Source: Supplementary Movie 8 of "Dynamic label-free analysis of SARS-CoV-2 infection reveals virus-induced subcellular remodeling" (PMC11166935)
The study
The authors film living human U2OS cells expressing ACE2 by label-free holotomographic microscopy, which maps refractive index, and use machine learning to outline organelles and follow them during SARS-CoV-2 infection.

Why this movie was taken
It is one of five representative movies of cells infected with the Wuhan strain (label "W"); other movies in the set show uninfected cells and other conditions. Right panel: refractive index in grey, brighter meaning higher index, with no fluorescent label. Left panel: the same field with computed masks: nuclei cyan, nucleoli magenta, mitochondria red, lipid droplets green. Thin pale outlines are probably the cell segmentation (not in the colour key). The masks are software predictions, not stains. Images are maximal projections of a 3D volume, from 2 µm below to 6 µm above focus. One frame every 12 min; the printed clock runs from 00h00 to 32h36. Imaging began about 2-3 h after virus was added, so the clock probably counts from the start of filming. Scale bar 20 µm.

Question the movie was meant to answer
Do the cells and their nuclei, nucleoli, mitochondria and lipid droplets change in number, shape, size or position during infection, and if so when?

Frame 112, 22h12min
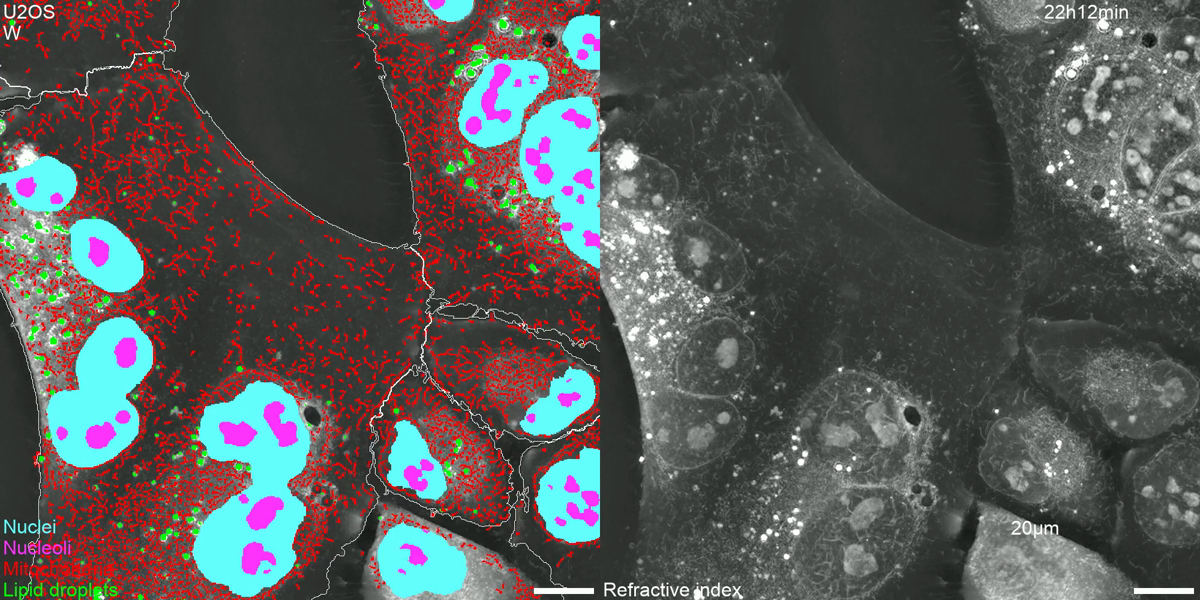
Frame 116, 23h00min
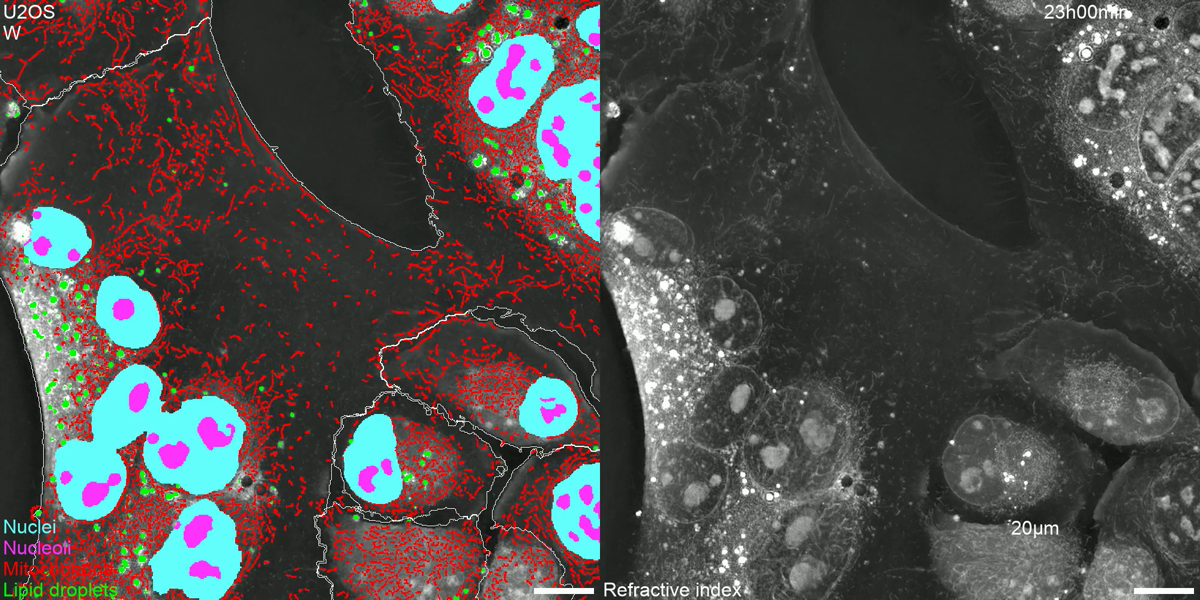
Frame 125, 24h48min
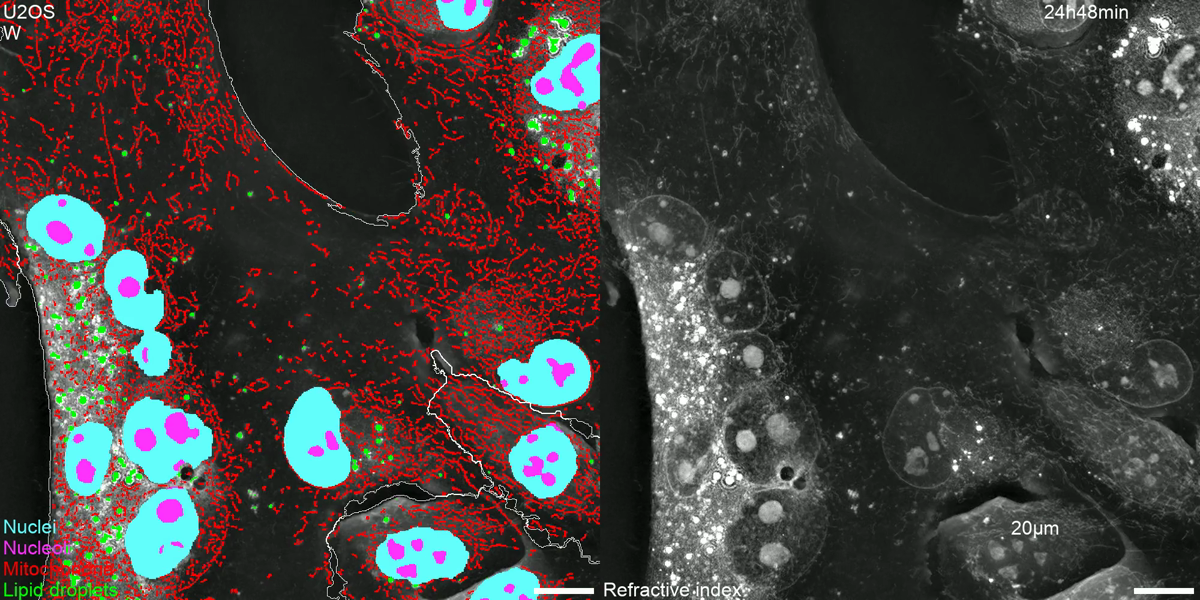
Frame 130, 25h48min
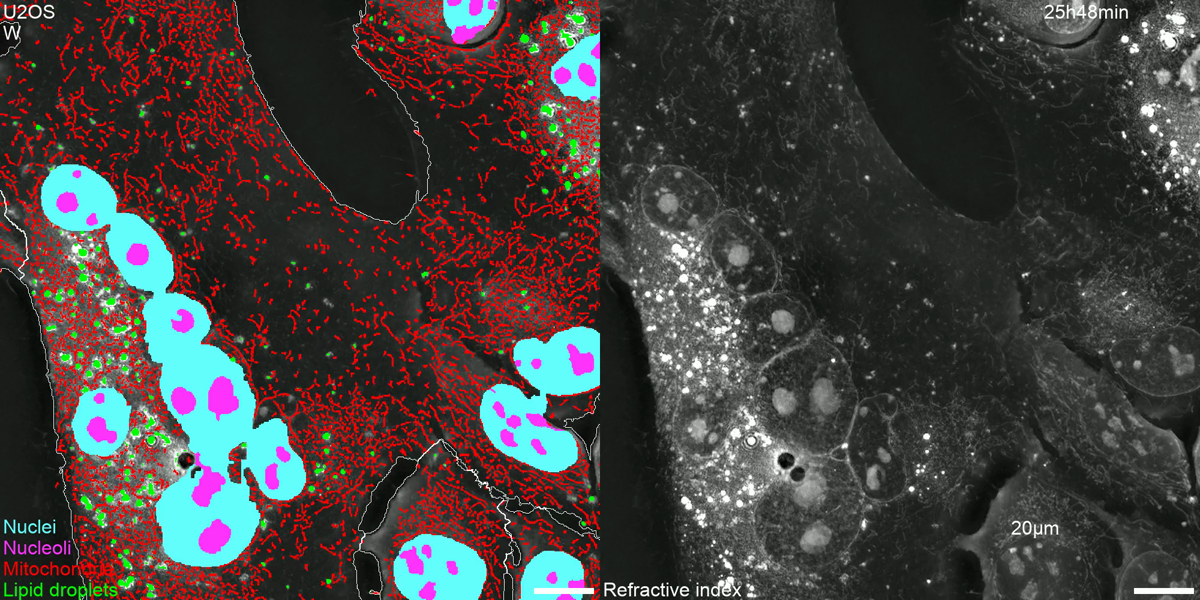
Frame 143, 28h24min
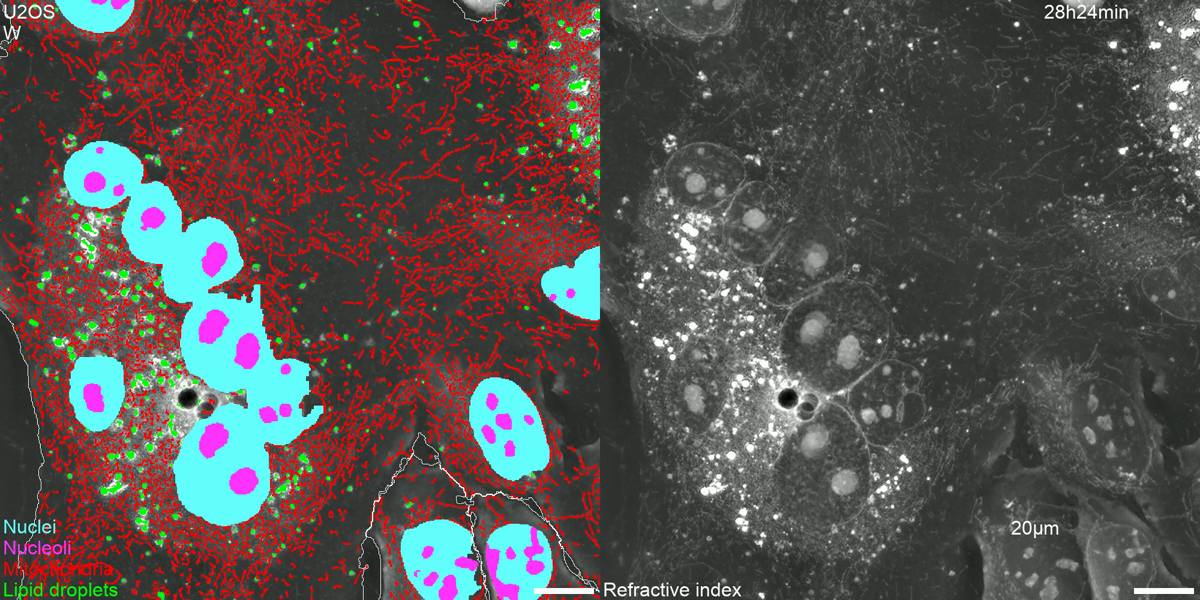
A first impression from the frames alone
The recruited nucleus travels ahead of its own perinuclear organelles, while its oppositely oriented sister stays behind. Frames: the lower sister's nucleus sits on the side facing the sheet, with its droplets and mitochondria behind it. It keeps this order while crossing about 20 µm in about 1 h. The upper sister has its organelle cluster facing the sheet and its nucleus on the far side, and that nucleus does not reach the row. Inference: if the organelle cluster marks the cell's own centrosome, the incoming centrosome is not leading. Envelope dynein walking on microtubules from the destination hub would fit, as proposed for nuclei entering myotubes. Nuclear orientation could affect recruitment. Only two nuclei are compared, and the upper sister's fusion is less certain.

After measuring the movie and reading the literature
Nucleus leads its organelles into one fused cell
In one virus-fused giant cell an incoming nucleus moved ahead of its own organelle cluster while its sister nucleus stayed away, but three nuclei in another fusion movie were gathered with their organelles on the leading side, so nucleus-first order is not required for a nucleus to be drawn in.

What could not be tested comes first: centrosomes and microtubules are invisible here, nothing was perturbed, and orientation was scored in only two movies.

When these cells fuse, their nuclei gather. Two daughters of one division lay beside a large fused sheet, and the borders of both fade at frames 118-119. The lower daughter's nucleus then travels into the cluster with its droplets and mitochondria following.

That description is right, for one nucleus. Measured from the dark vacuole in the hub, it stays at 47-50 µm for about an hour, closes from 47 to 30 µm in 1.2 h, and docks near 27 µm. The organelle cluster lies behind it, at 152-158 degrees, until docking, then slides round it.

The pair moves as one: nucleus and cluster stay about 17-19 µm apart during the approach. "Ahead" is therefore their order, not a nucleus leaving its organelles, and that order existed over three hours before fusion. Before contact the nucleus has a round front and an organelle-filled notch behind. On contact it flattens, with a strand and later a corner toward the cleft. Pulling, pushing and packing all fit.

The sister is a weak comparison. It began 105 µm from the hub against 47 µm, moved further off, had a dark slit between it and the sheet for over an hour, and reached the image edge. Its cluster faced the hub only obliquely.

Of four clearly oriented recruits, one was nucleus-first and three, all in Syncytin-1 movie S17, had organelles on the leading side: one nucleus drawn into a rosette, and two that met organelle side to organelle side. A binucleate cell in this movie is a partial further case. The S17 nucleus and the lower sister moved at similar estimated speeds, about 12 and 12.5 µm/h. The limit is that S17 uses another fusogen and is one movie, so an effect special to infection remains possible.

The source paper reports quick clustering of nuclei on fusion; the order of nucleus and organelles was not found in the passages, Figs 1, 3 and 7, or keyword-searched supplements. Figs 2, 4, 5 and 6 were not opened. The nearest other paper opened shows centrosome proteins moving onto U2OS nuclei after fusion with muscle cells, without nuclear travel.

Verdict: a real, well-resolved single event. The link between orientation and recruitment is not supported, and the motor mechanism is untested.

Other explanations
Rivals 1-3 are forces and are not exclusive of the main explanation.
1. Envelope dynein pulls the nucleus along hub microtubules. About 35% as a contributor. For: direct approach that ends at the row; strand at f129-131 and corner toward the cleft at f131-136. Against: no leading tip before contact; separation does not grow, as expected if the nucleus alone were pulled (unless the two are tethered). Untested.
2. Cluster or centrosome pushes from behind. About 20%. For: organelle-filled rear notch, flattening on contact. Against: the notch precedes motion, and flattening may be packing. Untested.
3. Bulk flow or shrinkage of the sheet. About 15%. Against: a few puncta between nucleus and hub looked nearly still at f124-128 by eye. Patch tracking failed (scores mostly below 0.5), so not measured.
4. Orientation itself decides recruitment. About 8%. For: 1 versus 1 sister. Against: 3 organelle-leading recruits in S17.
5. Drift or mask error. Below 3%: raw refractive index and relative distances show the event.

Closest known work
PMC11166935 (passages and Figs 1, 3, 7 opened): same cells, same movie set; nuclear clustering on fusion is reported. Left over: the order and timing for one nucleus. PMC2788420 (passages opened): nuclei of U2OS cells fused with differentiating myoblasts gain pericentrin and PCM-1 at their surface; fixed cells, muscle partner, no travel or orientation. PMC2850381 (abstract only): BICD2 brings dynein to nuclear pores in G2; no fusion. PMC13338233 (abstract only): emerin and centrosomal proteins at myonuclei. Dynein-driven nuclear migration in new myotubes is a lead from general knowledge; searches did not return that paper and it was not read. Searches for nuclear travel in virus syncytia found nothing closer.

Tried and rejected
An idea that organelle-first entry is slower was dropped: the two estimated speeds are alike (12 and 12.5 µm/h). Whole-field phase correlation gave shifts up to about 8 px per frame with errors of 0.84-0.98, so relative distances were used. Patch tracking of the sheet to test bulk flow failed. Organelle tracking before f123 slipped onto the nucleus. Upper-sister tracking after f127 is clipped by the edge. Nuclear masks cover the lower nucleus only partly and were not used. Orientation was not scored in S9, S10, S12 or S18.

